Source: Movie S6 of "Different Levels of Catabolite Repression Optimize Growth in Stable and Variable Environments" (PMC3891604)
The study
The authors compare how Saccharomyces cerevisiae strains grow and regulate genes when the carbon source is stable or changes. They also evolved a laboratory strain (S288c) by cycling it between glucose and maltose, then studied isolates from the evolved populations.

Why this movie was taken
It follows the maltose-use (MAL) genes in single cells and their descendants. The cells are Isolate 1, an evolved clone with an HXK2 mutation (HXK2 is a glucose-sensing gene), carrying a MALS-mCherry fusion. Red reports the maltase protein MalS; grey is brightfield. Cells first grown in glucose were grown exponentially for 24 h in glucose + maltose, then moved to the same mixed medium for filming, where both sugars are present. It is a single panel. The methods give brightfield every 5 min and mCherry every hour for this experiment. A clock in hours is printed (first frame 0.109 h); total duration is not stated. Scale bar 5 µm.

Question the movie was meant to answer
How does MALS expression in individual cells and their descendants behave over time as microcolonies grow in mixed glucose and maltose?

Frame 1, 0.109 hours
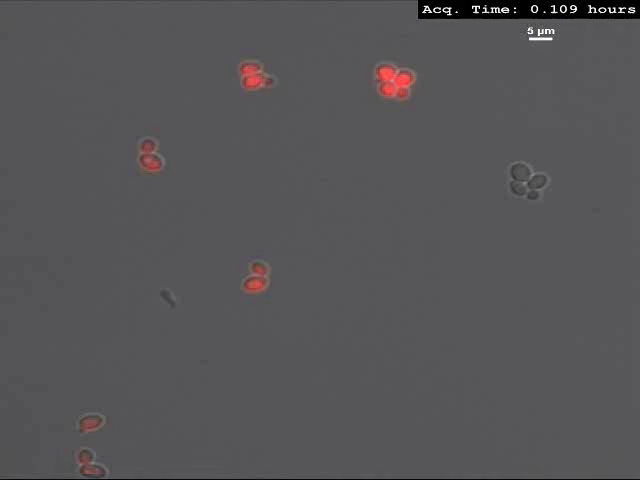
These budding yeast are choosing between two sugars, and MalS-mCherry reports that choice cell by cell. In S. cerevisiae generally, maltose enters through a MAL transporter, activates the MalR regulator, and so switches on the genes for the transporter and for MalS, the maltase that splits maltose into two glucoses. Because induction brings in more inducer, the circuit feeds back on itself. Glucose opposes it, partly through Mig1 and Hxk2, so the HXK2 mutation in this isolate probably loosens repression. The movie asks whether a cell's MAL state persists and passes to its descendants while both sugars are present.

After 24 h in the mix, the population is already split. Six of the seven small groups contain MalS, at levels from strong in one four-cell cluster to weak in the pairs, while one cluster of three cells and a small bud shows none detectable. Since these cells share a genotype and medium, the difference is probably regulatory, although a rare mutation or loss of the reporter can't be excluded. Both ON and OFF cells carry buds, so both appear to be cycling. Members of each cluster, probably close relatives, share a state, which hints at inheritance, but one frame cannot show it.

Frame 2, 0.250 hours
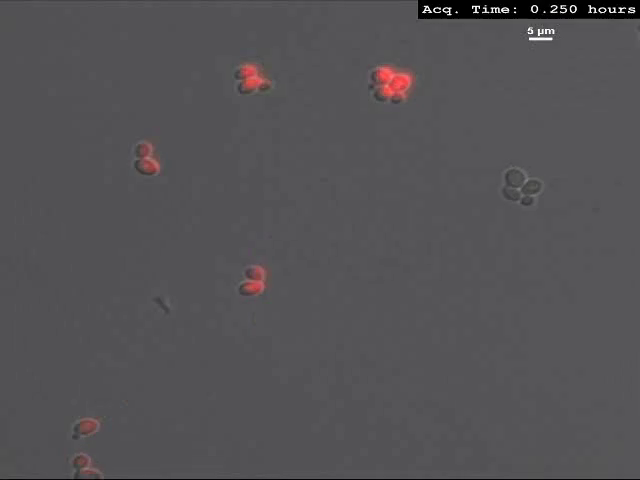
The yeast have barely advanced through their cell cycle in these eight and a half minutes, as expected when budding yeast on good sugar generally need about an hour and a half or more per division. The same seven groups remain, and the MalS-negative cluster still carries its small bud with no clear gain in size. Small buds are now easier to see on the lone MalS-positive cell and on the brightest cluster, but they may already have been there, so I would not call them new.

MalS itself cannot be judged over this interval. mCherry was sampled far more sparsely than brightfield, and the signal now sits displaced to one side of every cell by a similar amount, so it is probably the earlier reading laid over cells that have since drifted. The one-sided signal therefore does not mean that maltase has moved within cells or leaked out, and persistence of the ON and OFF states remains untested.

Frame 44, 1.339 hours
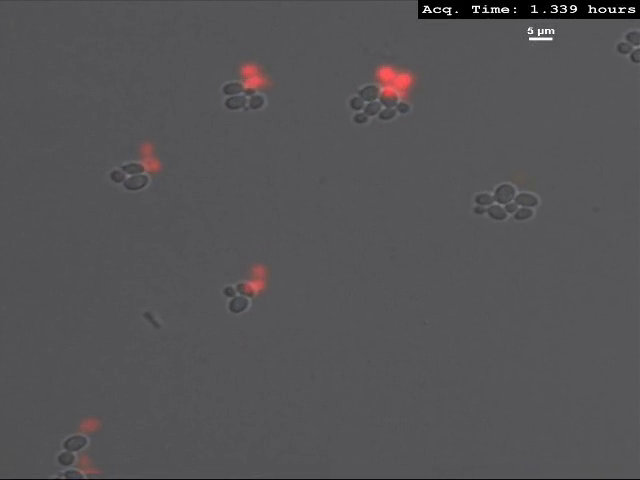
Both MalS-positive and MalS-negative yeast have kept growing and budding in the mixed sugars, so neither starting state prevents proliferation here. The MalS-negative cluster goes from four cell bodies to about seven: its existing bud enlarges and new buds emerge, probably fuelled mainly by glucose. The brightest cluster also adds buds, and the lone MalS-positive cell's bud swells substantially. Two weaker MalS-positive pairs produce their first visible buds only near 0.9 h. With so few cells at different cell-cycle stages, that delay is not evidence of a cost of MAL expression. Buds need not have separated yet, so these are not counts of completed divisions.

Inheritance of MalS is still unreadable, because the mCherry pattern stays put while the cells drift out from under it. The apparently unlabelled daughters have therefore not been shown to switch MAL off, nor can the group now entering at the edge be classified.

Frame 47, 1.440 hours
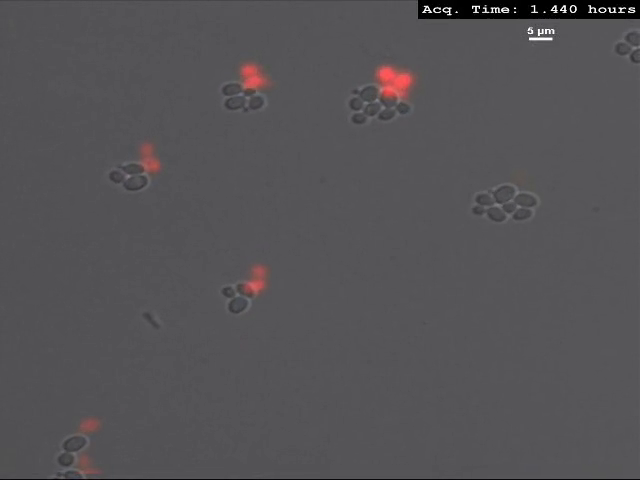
Yeast in both MAL states are starting new cell cycles. Within these six minutes a tiny bud appears on the outer edge of the brightest MalS-positive cluster, and the MalS-negative cluster shows what is probably another, wedged between two of its larger cells. In budding yeast generally, bud emergence follows commitment at Start, when G1 cyclin–CDK activity lets Cdc42 focus growth on one patch of the cortex. A bud can therefore become visible within one brightfield interval, while existing buds, such as those on the weaker MalS-positive pairs, enlarge too little to measure.

New buds in both groups support the earlier reading that sugar supply, whether mostly glucose or partly maltose, permits proliferation in either state. One event in each cannot compare their growth rates. MalS itself remains untested: the mCherry pattern is still unchanged and offset from the cells, so the new buds' MAL state is unknown.

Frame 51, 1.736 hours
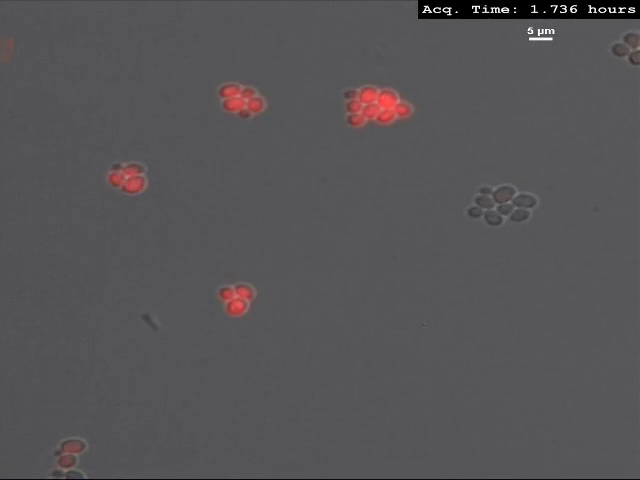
Maltase-positive yeast have passed the MAL ON state or its product to their progeny, while the OFF lineage remains OFF. A fresh mCherry reading at about 1.6 h falls on the cells, confirming that the earlier offset was drift. MalS now fills the mothers and the larger buds and daughters in the fully visible ON clusters. The initially negative cluster, now about eight bodies, has at most a trace in one large cell, too faint to call induction. The group that entered at the right edge is also barely above background in this, its first reading.

The two fully visible pairs that began weaker are now about 1.4 and 1.6 times brighter per unit area, even though their cytoplasm is shared among more bodies. The brightest cluster is unchanged, so a general change in display cannot explain this, and continued MalS synthesis is more likely than inheritance of old protein alone. Active MAL feedback, with repression probably loosened by the HXK2 mutation, would explain it. The lower-left group stays weak, so ON colonies differ in level as well as in state.

The newest buds look dim, probably because they are thin and mCherry matures slowly, so this is not switching off. The tiny buds on both the ON and OFF clusters have enlarged, so both lineages keep growing.

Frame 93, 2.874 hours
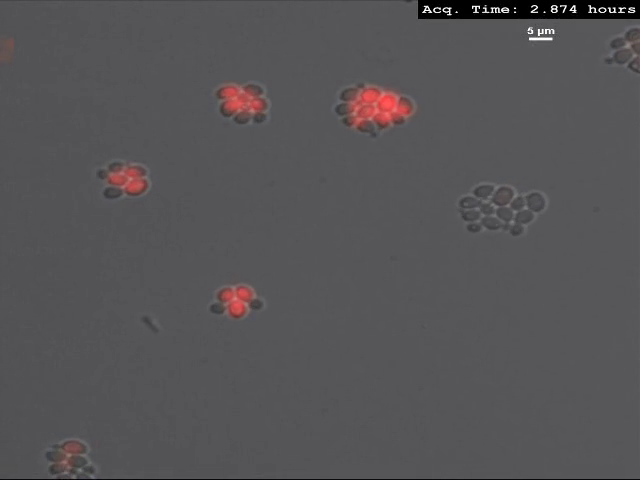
Both lineages go through another round of budding in the mixed sugars, and the MAL ON cells show no obvious growth penalty. The OFF microcolony rises from about eight bodies to about thirteen, with new buds appearing mainly from about 2.2 h and swelling afterwards. The ON clusters expand by a similar factor: the three-cell group reaches five after two buds emerge near 2.4 h, and its four-cell neighbour reaches about six. So few cells at mixed cell-cycle stages cannot rule out a modest cost of making maltase, or a modest benefit.

MalS inheritance in this new generation is not yet readable. The mCherry pattern still matches the 1.6 h reading, and in the weak cluster at the field's edge it now falls partly between cells that have grown and shifted. The dark buds ringing the ON clusters are therefore probably unsampled rather than repressed, and the faint trace in the OFF colony gains no new support.

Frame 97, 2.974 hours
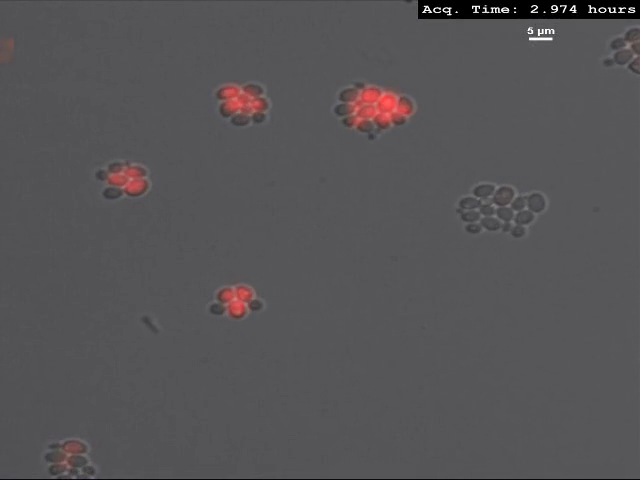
Cells on both sides of the MAL split continue to enter new cell cycles, and six minutes is long enough to reveal bud emergence but not a difference in growth rate. The OFF microcolony gains what is probably a new bud, a tiny bump between two cells on its outer edge, while a small bud on its opposite side becomes more distinct. The four-cell-derived ON cluster also shows a probable new bud between its upper cells, and the small bud projecting from the brightest ON cluster stands out more clearly. Such small bumps can also be sharpened by slight focus changes, so I would treat them as likely rather than certain starts.

MalS gives no new information: the mCherry pattern is unchanged, so the dark buds around the ON clusters are still unclassified. Their MAL state needs a fresh fluorescence reading, as does the faint trace in one cell of the OFF lineage.

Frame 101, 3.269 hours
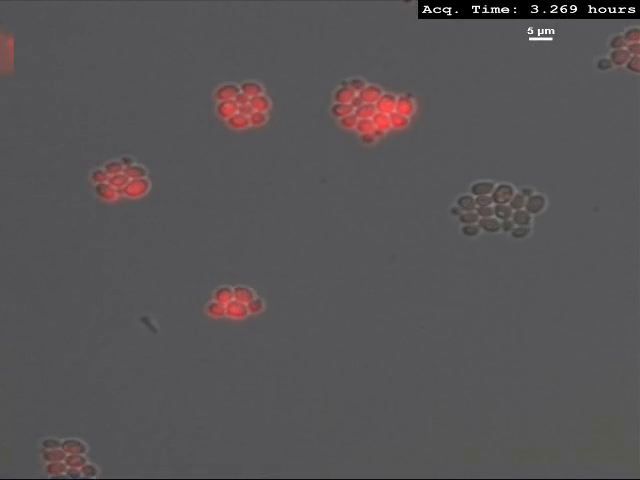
The MAL ON state has passed into another generation. A fresh mCherry reading at about 3.1 h shows MalS in the daughters and larger buds that had looked dark around the ON clusters, confirming that they were unsampled rather than repressed. Average MalS per unit area in the four fully visible ON clusters has changed by no more than about 10% since 1.6 h while each nearly doubled in area, so the lineages are still making MalS, not just dividing up old protein. The smallest buds remain faint, as expected for thin buds and slowly maturing mCherry. The right-edge group, barely detectable at 1.6 h, now holds clear though still weak MalS, so its cells are probably inducing.

The OFF lineage stays far below the ON clusters, but one family in it may be starting to express. The large cell that held the earlier trace is now the most labelled cell of the colony, at least double its previous signal, and a few touching cells share a weaker glow while the outermost cells stay at background. It is still only about a tenth to a fifth of ON level, so leaky basal expression remains possible. Buds keep enlarging in both lineages, and a new one appears beside the brightest ON cells, so growth continues in both states.

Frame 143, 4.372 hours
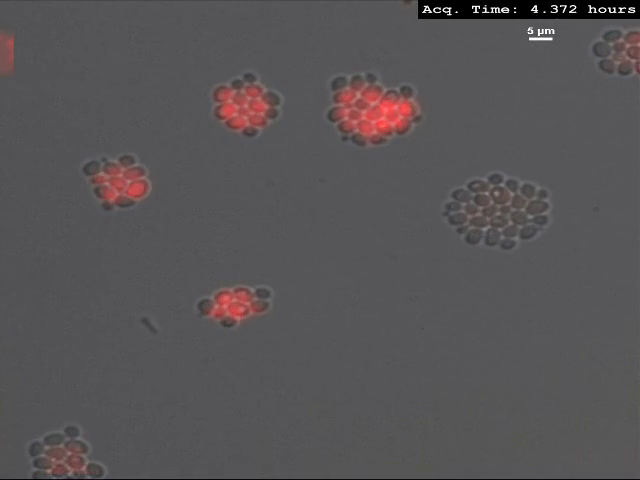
Both MAL lineages complete most of another round of budding, and neither clearly outgrows the other. The OFF microcolony goes from about 17 cell bodies to about 28, while the small lower ON cluster goes from five or six to about eight or nine. These rough counts imply doubling of bodies in about an hour and a half to two hours. Maltase production therefore still carries no obvious cost or benefit here, probably because available glucose supports both lineages.

New buds appear unevenly, as expected in asynchronous cells: the brightest cluster's upper buds swell by about 3.8 h, whereas one on its outer flank becomes clear only near 4.2 h. Most visible growth is at the colony margins, where there is free space; crowding inside probably pushes existing cells outward too.

The mCherry pattern still matches the 3.1 h reading. The dark ring around each ON cluster, including daughters approaching mother size, is therefore unsampled growth, not evidence that MAL has switched off.

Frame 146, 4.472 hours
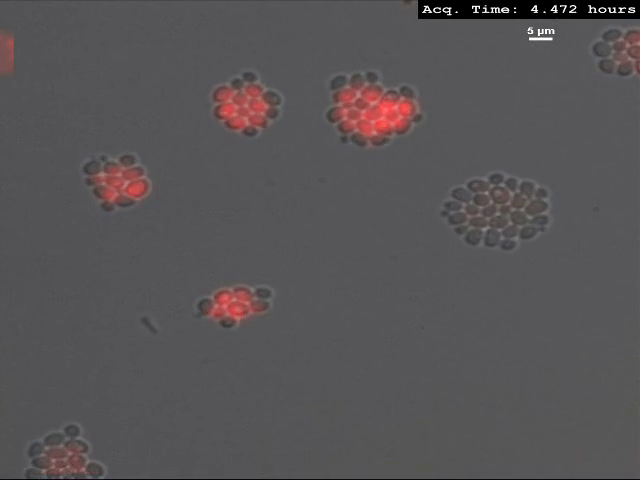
Yeast on both sides of the MAL split keep adding to existing buds, and six minutes is only about a twentieth of the doubling time estimated earlier, so little more should be visible. In the brightest ON cluster, the buds on its outer flank and lower edge stand out slightly more. The OFF microcolony shows what is probably a new bud, a tiny bump on its outer margin facing away from the ON clusters, and the small bud on its opposite side is a little clearer. These differences are close to what a slight focus change could produce, so only the continuation of budding in both lineages is secure, not any difference in its rate.

MalS is still uninformative, because the mCherry pattern remains the 3.1 h reading. The dark daughters around the ON clusters are now large enough that the next reading, due at about 4.6 h, should show whether they carry maltase and whether the OFF lineage remains low.

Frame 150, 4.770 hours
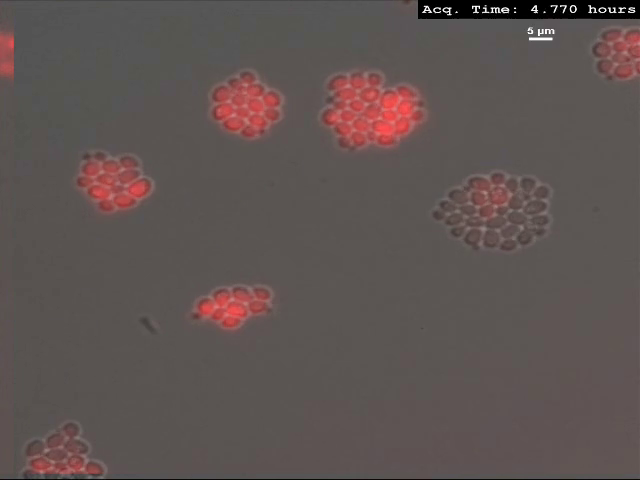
A small family of cells inside the OFF microcolony is switching MAL on. In the fresh mCherry reading at about 4.6 h, about five touching cells stand out several-fold above their siblings, and the strongest is the large cell that carried the early trace and was already the most labelled at 3.1 h. The field background has also risen, but that cannot explain a contrast within one colony. Shared medium makes simple glucose exhaustion an incomplete explanation. More probably, chance expression of transporter or MalR let one ancestor cross the feedback threshold and pass that state on, although separate inductions are possible. Their MalS remains below that of the bright ON clusters, as expected early in induction, and most of the colony stays low.

The daughters that looked dark around the ON clusters contain MalS, often near their mothers' level, so ON has persisted through another generation, with continued synthesis. The right-edge colony has roughly doubled its MalS since 3.1 h, a second, gentler rise toward ON. The lower-left cluster is still weaker and uneven, its bottom cells now brighter than its upper ones.

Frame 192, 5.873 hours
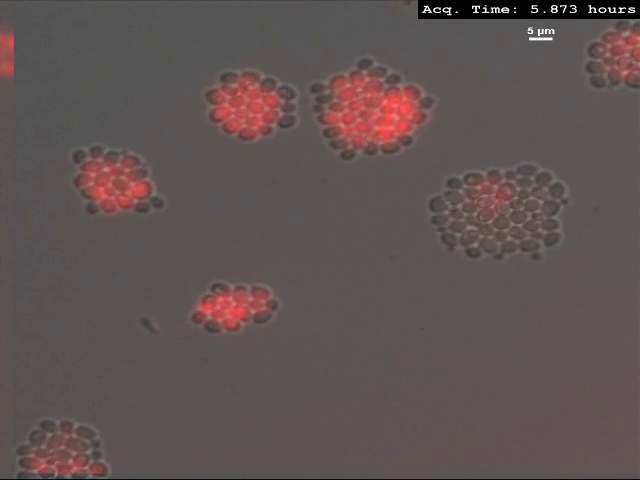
Yeast in both MAL states pass through most of another budding cycle, with growth again evident mainly as new cells at the colony margins. The OFF microcolony expands from roughly 35 cell bodies to about 50, and the ON clusters gain a ring of daughters. On the brightest ON microcolony, founded by the four-cell cluster, a bud on the upper edge is small at about 5.1 h and approaches daughter size by 5.9 h, while new cells fill the notch between its two lobes. Its three-cell-founded neighbour grows toward it, but a gap still separates them. Growth is broadly similar in both states, so there is still no sign that sugar has become limiting or that maltase imposes a large cost.

The mCherry pattern remains the 4.6 h reading, so the dark rims do not show MAL switching off. In the OFF colony, the cells under the small MalS-positive patch have shifted, so spread or persistence of that induction cannot be judged yet.

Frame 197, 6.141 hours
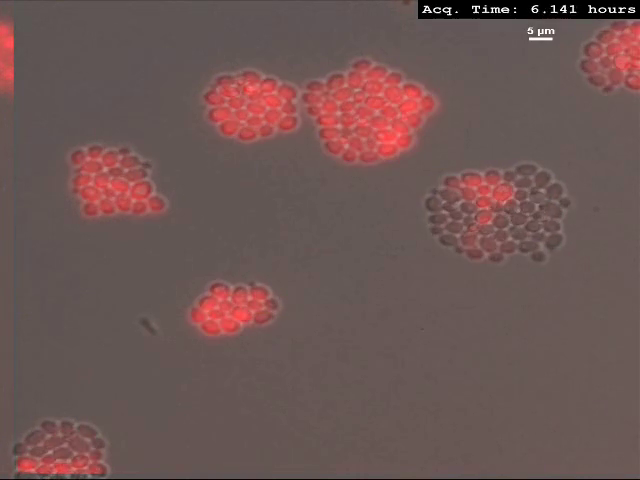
The MAL switch is strengthening and spreading along part of the formerly OFF lineage. In a fresh mCherry reading, about eight cells on its upper flank, plus one deeper inside, carry clear MalS, up from the fainter four or five at 4.6 h, and some approach the ON clusters' level. A second, weaker group of about five cells lights up at the lower margin, while most of the colony stays low. The field background has risen again but cannot produce this contrast. The upper patch supports heritable induction with positive feedback. The lower group is probably either a later, separate induction or distant relatives now crossing the threshold; falling glucose could be raising the odds for all.

Daughters that had ringed the ON clusters in the dark now contain MalS, so ON persists through another generation. The right-edge colony, barely labelled at 1.6 h, now matches the long-ON clusters, so slow induction can carry a whole colony across. The lower-left cluster is uneven: its bottom cells are bright and its upper cells weak. Those upper cells are no dimmer than before, so they have not switched off; separate weak founders inducing at different speeds is more likely. Colony size changes little in 16 minutes.

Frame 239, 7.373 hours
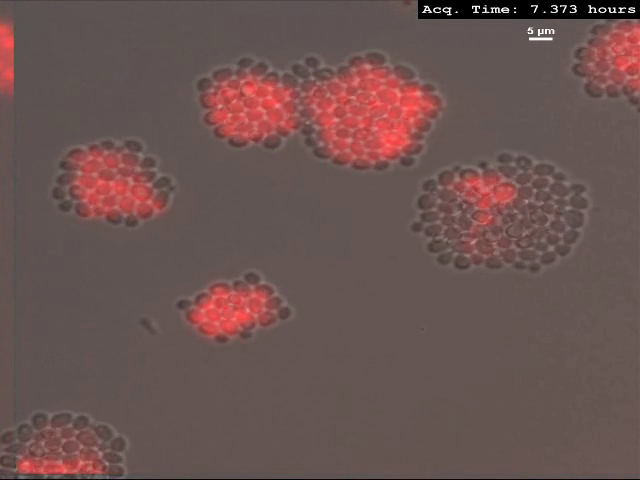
Both MAL lineages pass through much of another budding cycle, still at similar rates. The OFF-founded microcolony and the smaller ON clusters each spread over roughly one and a half times their former area, so a doubling still takes about two hours. Two bright ON clusters that were nearly touching are now bridged: buds appear in the gap from about 6.7 h and reach daughter size by 7.4 h. Cells evidently still have usable sugar, and making maltase carries no obvious cost.

In the middle of the OFF-founded colony, some cell outlines blur and overlap from about 7.1 h. Growth in the crowded interior is probably forcing cells above or below their neighbours, so areas and counts there will increasingly underestimate growth.

MalS induction cannot be followed here, because the mCherry pattern is still the 6.1 h reading while cells move beneath it. The dark rims around ON clusters and the unlabelled cells bordering the newly induced patch remain unsampled, so neither spread nor loss of MAL expression has been shown.

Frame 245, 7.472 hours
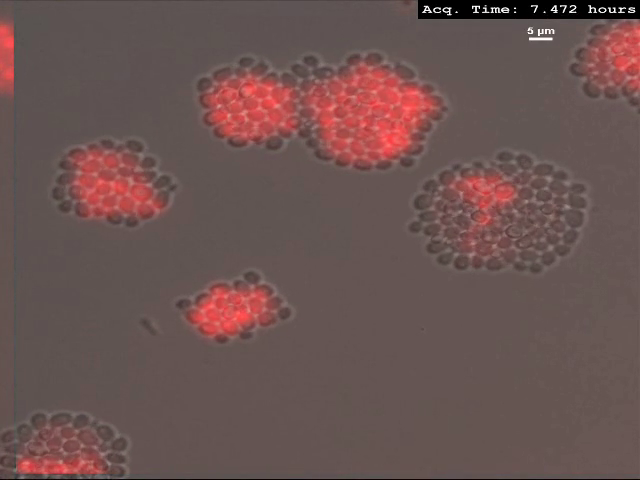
Yeast in both MAL states keep enlarging existing buds, and six minutes, about a twentieth of their doubling time, allows little else. At the tip of the large ON microcolony facing away from its bridged neighbour, a small bud now projects a little further, and one on the outer flank of the left-hand ON cluster is clearer. Both sugar-use states therefore still support growth, but these changes are too small to compare rates.

In the OFF-founded colony, a few more interior cells show doubled or overlapping outlines, including near the induced patch. This fits the earlier idea that crowded cells are being pushed out of the single layer, although a slight focus change could add to it.

MalS is uninformative because the mCherry pattern is still the 6.1 h reading. The next one, due at about 7.6 h, should show whether induction has spread among the patch's descendants and whether the daughters ringing the ON clusters carry maltase.

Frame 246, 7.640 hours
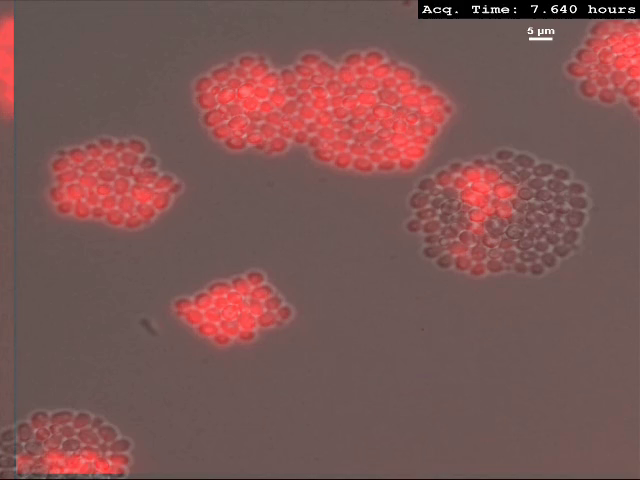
The MAL ON state has reached another generation, and the OFF-founded colony is inducing at different speeds in different sectors. A fresh mCherry reading at about 7.6 h shows MalS in nearly all the daughters that had ringed the ON clusters in the dark, including those bridging the two merged clusters. Continued maltase synthesis at least offsets dilution by growth.

In the OFF-founded colony, the upper patch now has roughly a dozen bright cells extending inward, against about eight at 6.1 h. Division over 1.5 h could account for most of that, so inheritance with positive feedback needs little new recruitment. The lower group has strengthened too, roughly doubling or more since 6.1 h, but with only one or two clearly brighter cells it lags the upper patch, which suggests slower or later induction. Cells on the left flank have also risen to a weak label while the right half rises least, a sectoring that fits family-linked induction better than uniform sugar depletion. Glow from crowded, overlapping cells may add to it.

In the lower-left cluster the weaker upper cells have brightened since 6.1 h, and the right-edge colony, initially almost unlabelled, is now among the brightest. Both show that a weak MAL state can climb toward full ON.

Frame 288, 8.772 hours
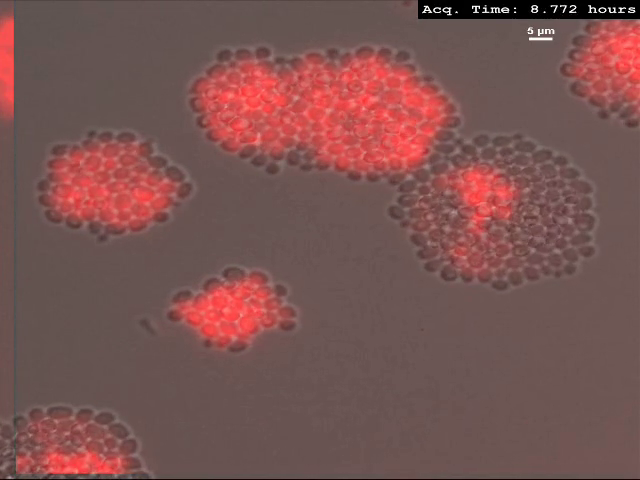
The MAL ON and OFF-founded microcolonies have grown into contact, so neighbouring cells with different sugar-use histories now share nearly the same local medium. Buds fill the narrow gap between them from about 8.2 h, and daughter-sized cells bridge it by 8.8 h. Because the bridging cells are not yet sampled for MalS, their lineage is uncertain. A sharp MalS boundary across this seam would favour inherited regulatory state over local sugar differences.

All colonies keep adding cells at their margins. The OFF-founded colony and the left-hand ON cluster each spread to roughly 1.4 times their area, close to the two-hour doubling seen before. The large ON colony spreads less, but outlines now overlap in its interior too, so cells are probably being squeezed out of the layer; slower growth from crowding or falling sugar is also possible.

The mCherry pattern is still the 7.6 h reading, so the dark rims and the apparently static induced patch show neither loss nor arrest of MAL expression.

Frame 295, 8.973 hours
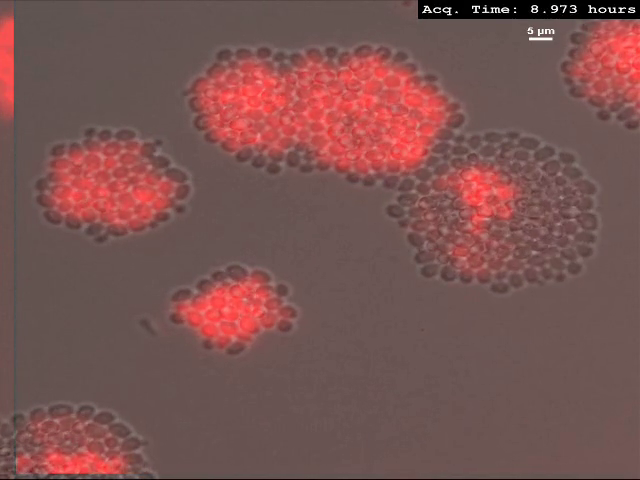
Yeast in both MAL states are still starting new buds and enlarging existing ones, so sugar has not become limiting enough to stop growth. Over these 12 minutes, about a tenth of a doubling time, small buds become more distinct on the outer flanks of the left-hand ON cluster and at the far tip of the large ON colony. The OFF-founded colony's free margin also moves slightly outward as its rim cells and buds swell. These changes are too small to compare growth rates between the two states.

Where the ON and OFF-founded colonies meet, the cells stay tightly packed, with no obvious rearrangement. Whether MAL state changes sharply across this contact remains untested, because the mCherry pattern is still the 7.6 h reading. The dark rim cells and the fixed outline of the induced patch therefore say nothing yet about spread or loss. Fresh readings have come about every 1.5 h, so the next is probably due near 9.1 h.

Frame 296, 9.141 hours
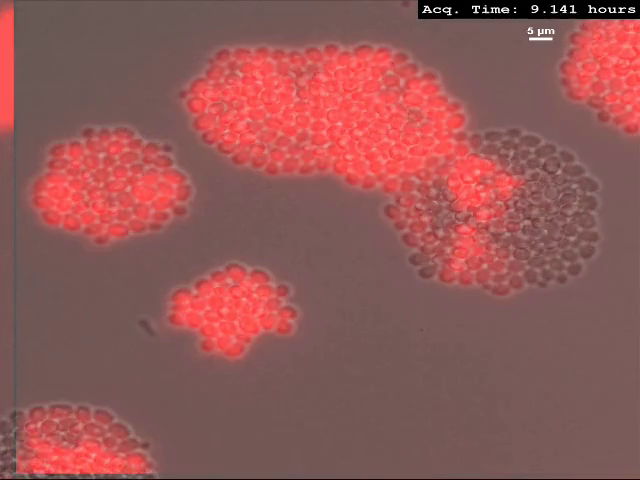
MAL expression is now spreading through about half of the OFF-founded colony, while the other half stays OFF beside it. In a fresh mCherry reading at about 9.1 h, the upper patch is larger and the lower group, weak at 7.6 h, has become a bright cluster reaching the margin, as expected of slow induction that feeds on itself. Left-flank cells have more than doubled and now carry moderate MalS, so more cells are probably crossing the feedback threshold, perhaps helped by falling glucose.

The right half remains dark right up to the contact with the ON colony, where low-MalS cells lie within a cell or two of bright ones. At the inner edge of the upper patch, MalS likewise falls by about four-fifths over roughly one to two cell lengths. Local sugar differences alone can hardly explain so sharp a boundary, which favours inherited regulatory state. Elsewhere the seam is graded, and the labelled bridging cells could be ON descendants or newly induced.

Rim daughters around the ON clusters contain MalS, so ON persists again, and the lower-left cluster's weak upper cells have strengthened. The right-edge colony is now among the brightest, although it was barely labelled at 1.6 h. Near-saturated display and higher background prevent comparing levels among bright cells.

